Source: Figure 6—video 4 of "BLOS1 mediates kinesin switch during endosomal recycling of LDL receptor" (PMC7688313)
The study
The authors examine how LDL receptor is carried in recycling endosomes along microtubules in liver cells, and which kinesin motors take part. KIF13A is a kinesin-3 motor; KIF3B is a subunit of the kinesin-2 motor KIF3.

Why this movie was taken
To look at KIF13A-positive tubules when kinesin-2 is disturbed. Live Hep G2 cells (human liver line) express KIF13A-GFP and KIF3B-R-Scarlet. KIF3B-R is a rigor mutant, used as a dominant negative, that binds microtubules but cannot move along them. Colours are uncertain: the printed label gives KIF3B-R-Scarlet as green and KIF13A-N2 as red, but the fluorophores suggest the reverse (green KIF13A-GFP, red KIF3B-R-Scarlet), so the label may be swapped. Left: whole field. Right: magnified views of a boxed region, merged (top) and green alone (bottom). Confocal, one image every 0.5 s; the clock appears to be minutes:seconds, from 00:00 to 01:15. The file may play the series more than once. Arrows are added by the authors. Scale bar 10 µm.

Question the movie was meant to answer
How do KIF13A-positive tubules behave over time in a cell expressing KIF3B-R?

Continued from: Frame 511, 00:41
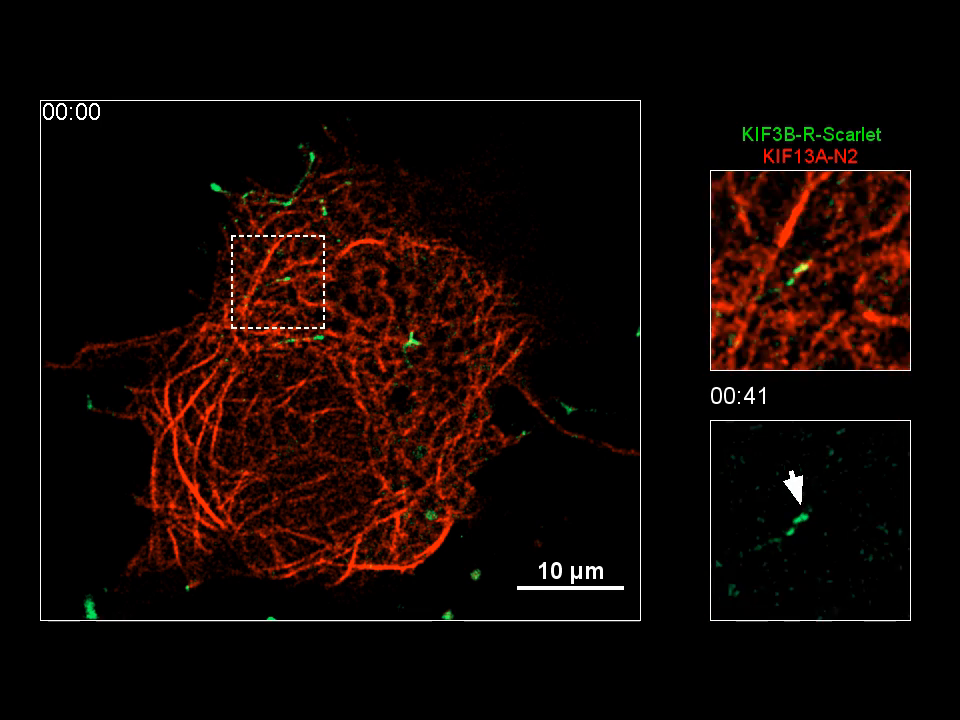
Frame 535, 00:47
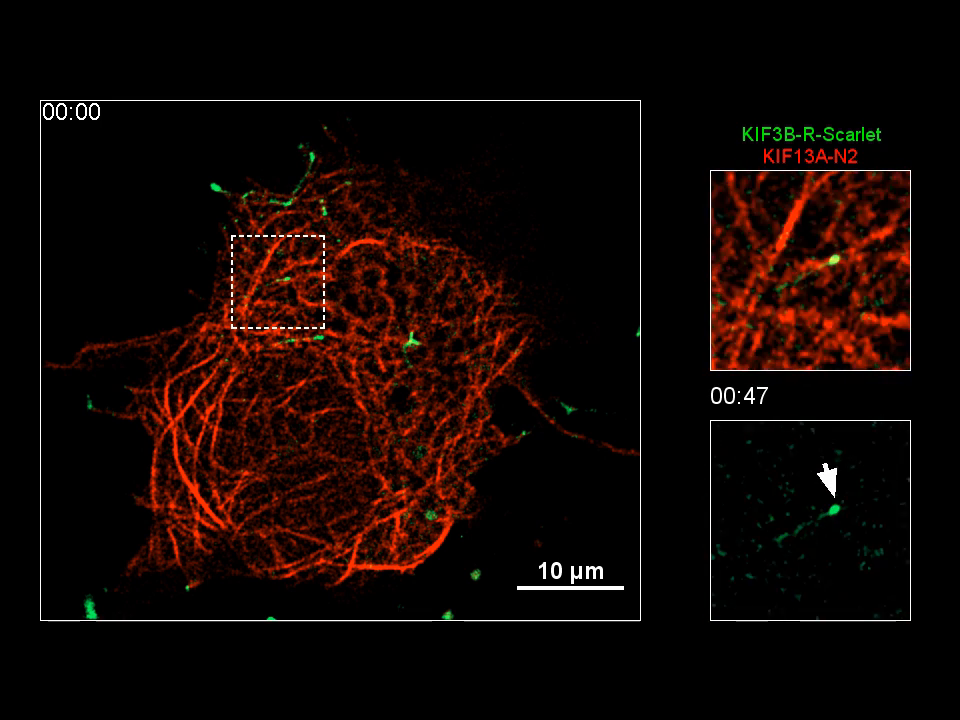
The boxed KIF13A-positive tubule recovers from its spring-back at once and extends again, so motors probably regained a grip within about a second. From 00:41 to 00:47 its tip advances about 1.3 µm along the earlier line, with no pause longer than a second, and returns almost exactly to its starting position. At about 0.2 µm/s this is slightly faster than the previous extension, but still slow for a kinesin-3.

The bright, beaded front becomes a compact, round tip on a thin tail about 3 µm long, trailing toward the KIF3B-R-decorated bundle. KIF13A and membrane may be gathering at a pulled tip while the neck stretches thin, though the tail is too faint to show that its base is fixed.

A second slow-gain cycle after a fast loss supports motors working against membrane tension. Rigor-decorated tracks therefore still permit renewed pulling here; whether this position is a limit depends on whether the tip passes it.

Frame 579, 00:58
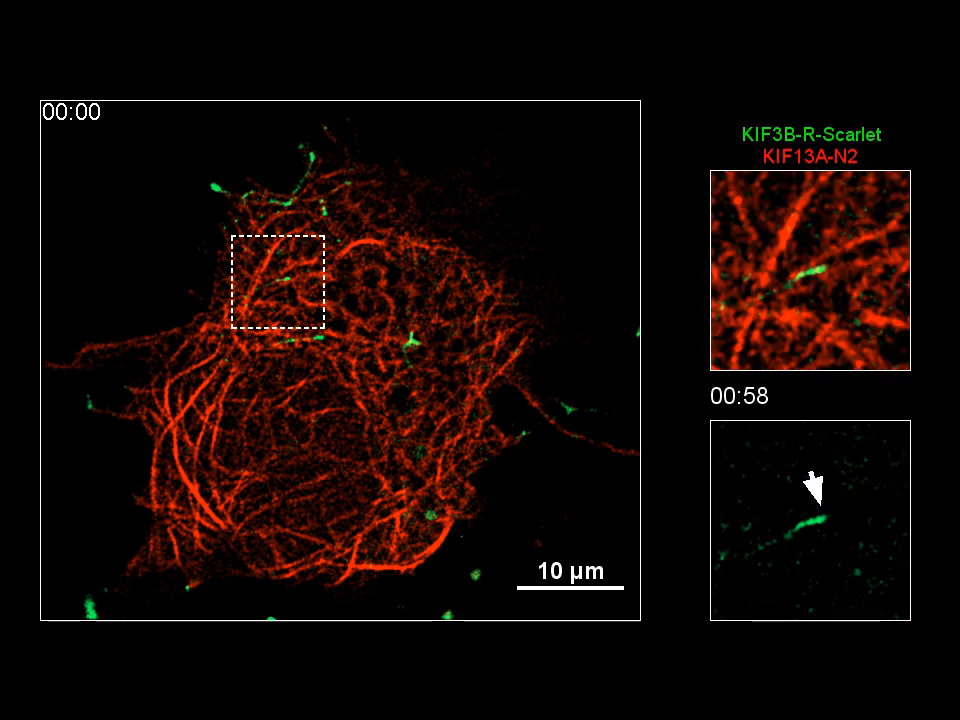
The boxed KIF13A-positive tubule reaches about the same limit again and gives way, so the renewed grip again produced no net advance. By 00:49 its tip stands perhaps 0.3 µm beyond where it stopped at 00:38, but no farther than its first extension at about 00:02. It then slips back about 1 µm toward the KIF3B-R-decorated bundle by 00:53, regains roughly 0.4 µm by 00:57, then slips slightly at 00:58. The retreat, about 0.25 µm/s, is no faster than the last advance. That weakens my slow-gain, fast-loss pattern: motors may have yielded gradually, or dynein may have pulled the other way.

As the tip withdraws, the round end becomes a bright rod about 1.5 µm long, probably because membrane from the stretched neck gathers behind it. A spot that looks detached at 00:57 gives way at 00:58 to a faint tail reaching back to the bundle, so fission is not supported. A tethered tail or the end of usable track could set this limit, as could local KIF3B-R obstruction.

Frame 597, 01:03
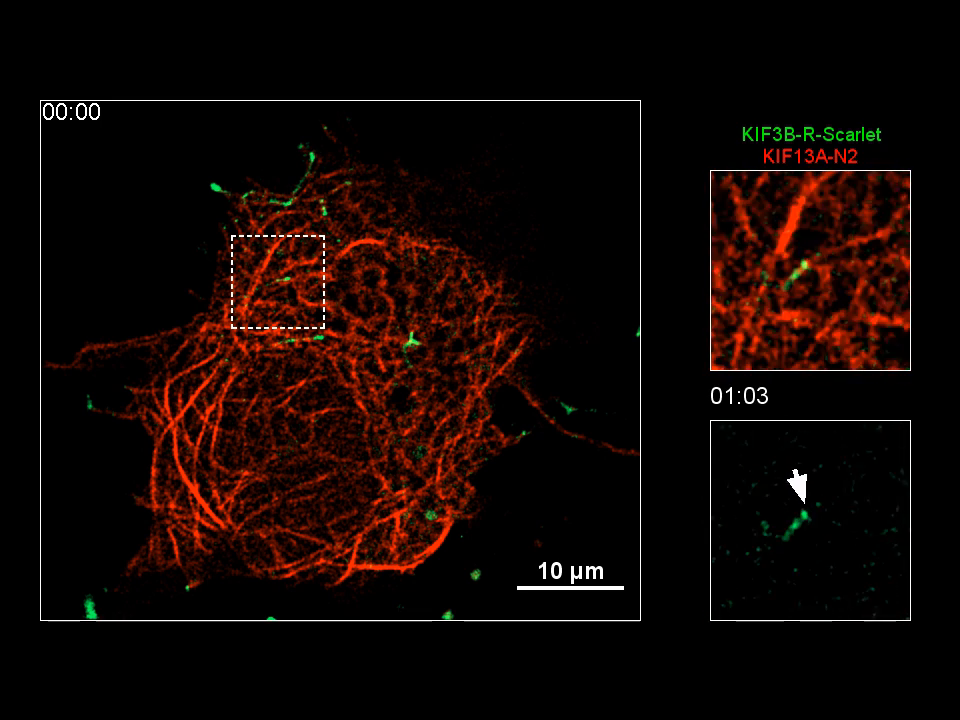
The boxed KIF13A-positive tubule keeps losing ground and turns off its earlier line, so the small slip at 00:58 was the start of a longer retreat. Its tip falls back about 0.4 µm by 00:59, roughly holds until 01:01, then withdraws about as far again by 01:03. This stepwise loss, about 0.2 µm/s on average, looks more like repeated partial yielding than one snap-back, though dynein pulling could produce it too.

From 00:59 the bright rod also steepens, from about 20° to nearly 50°, leaving the decorated filament it had followed and approaching the direction of the thick KIF3B-R bundle. It shortens and turns beaded, much as at 00:41. Motors have probably released the old track, letting the tubule relax or catch a crossing microtubule. The tail is now only scattered spots and the rod is dimmer at 01:03, but the neighbouring filaments are no fainter than before, so a general focus shift is unlikely; the tubule alone may have tilted out of the plane or thinned, and fission cannot be inferred. No transport has followed, and KIF3B-R's role remains untested.

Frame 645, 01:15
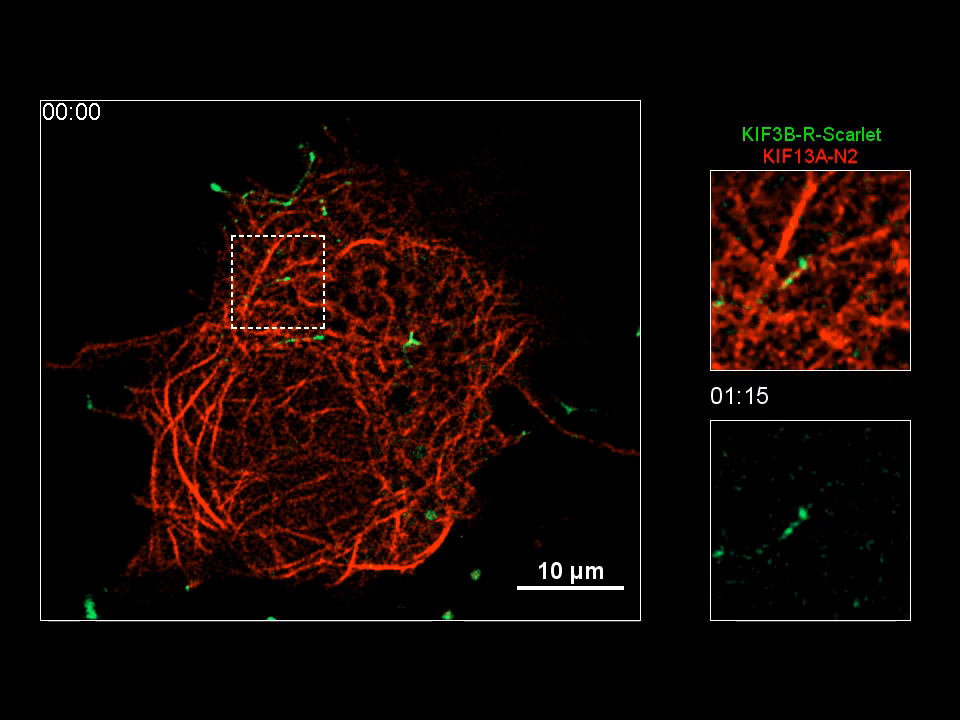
The boxed KIF13A-positive tubule stops retreating and remodels in place, as if pulling and restoring forces were roughly balanced. From 01:03 to 01:15 its tip stays within about 0.3 µm, with no net advance, while its shape keeps changing: the end thickens and kinks by 01:05–01:07, becomes a compact spot on a faint neck at 01:09, spreads into a rod at 01:11, then thins into a beaded line. Membrane and KIF13A may be moving between tip and neck as motors bind and release, though focus shifts could add to this.

By 01:05 the tail is again nearly continuous toward the KIF3B-R-decorated bundle, so the broken tail at 01:03 was probably dim or out of focus, not severed. At 01:15 spots continue past the bundle to the box edge, which may be more tail or a separate carrier.

The tip finishes about 1.3 µm behind its starting position. This tubule was thus repeatedly extended and pulled back without sustained transport; other membrane in the cell did travel, so a local tether or obstacle is plausible, but only a control could implicate KIF3B-R.

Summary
Recycling endosomes carry receptors such as LDL receptor in membrane tubules that motors draw along microtubules, while membrane tension, tethers and opposing motors can pull them back. I read the dense filament signal as rigor KIF3B-R on microtubules and the sparse signal as KIF13A, so the printed label is probably swapped; the paper's other KIF3B-R recording shows the rigor motor as the same dense network. Across the cell, a branched KIF13A element straightened by 00:20, let go at its rear at about 00:29–00:30, and ran about 6 µm outward as one faint tubule by 00:37. Peripheral membrane formed a Y by 00:48 that lasted to 01:13, while a long internal tubule kept its tip nearly fixed.

The boxed tubule, shown again in the magnified series, lost ground by 00:05 and replaced its leading end with a new arm. That arm swung onto a KIF3B-R-decorated bundle by about 00:15, and the tubule folded up by 00:21. It extended again at 00:23–00:38, sprang back by 00:41, and recovered to a round tip on a thin tail at 00:47. It withdrew in steps from 00:49 to 01:03, then remodelled in place, ending about 1.3 µm behind its start. Motors working against a restoring force would explain these cycles, but neither was seen directly.

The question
In this KIF3B-R cell, KIF13A-positive tubules persist and keep changing shape, but the boxed one makes no sustained net advance. It bends, extends at about 0.15–0.2 µm/s, retracts and extends again; 00:15–00:17, 00:23–00:38, 00:41, 00:47 and 00:58–01:15 show this best. Its extensions are far slower than the 1.55 µm/s of single KIF13A motors in vitro (PMC9364601). Movement is not abolished: a second element entered the box at about 0.8 µm/s, turned around and left again (00:29–00:36), and the branched element made its long run. The movie answers how these tubules behave in one cell clearly for the boxed tubule and partly for the rest. It cannot show that KIF3B-R causes the behaviour, because it contains no control cell. The paper's companion recording of KIF13A-GFP gives a partial comparison: control cells hold many long tubules, some with tips at the cell edge, while in KIF3A-depleted cells the marked tips fall back short of it. The boxed tubule resembles the second pattern, but that is depletion in other cells, not a matched control.

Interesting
First, the boxed tip reached nearly the same limit, within about 0.4 µm, at 00:02, 00:38–00:39 and 00:49. A tethered base, a track end or a local obstacle could set it. I am fairly sure of the recurrence, unsure of the cause. Labelling microtubule ends and cutting the tail with a laser would separate these; a tip that advances after the cut would favour a tether. The branched element, which ran only after its rear let go, makes a tether worth testing first.

Second, the tubule's end alternated between round tip, rod and beaded line (00:47, 00:58, 01:15). Membrane may flow between tip and neck as tension changes, or the neck may begin to constrict. Confidence is moderate, since focus may contribute. Fast volumetric imaging with a membrane marker and a tension probe would test it.

Third, the tip lay along the crossing bundle around 00:15–00:19 and then left it, suggesting brief capture by another track. Confidence is low, because overlap is not attachment. Super-resolution imaging of tubules and microtubules, with acute dynein or KIF13A inhibition, could show whether motors grip there and which ones.

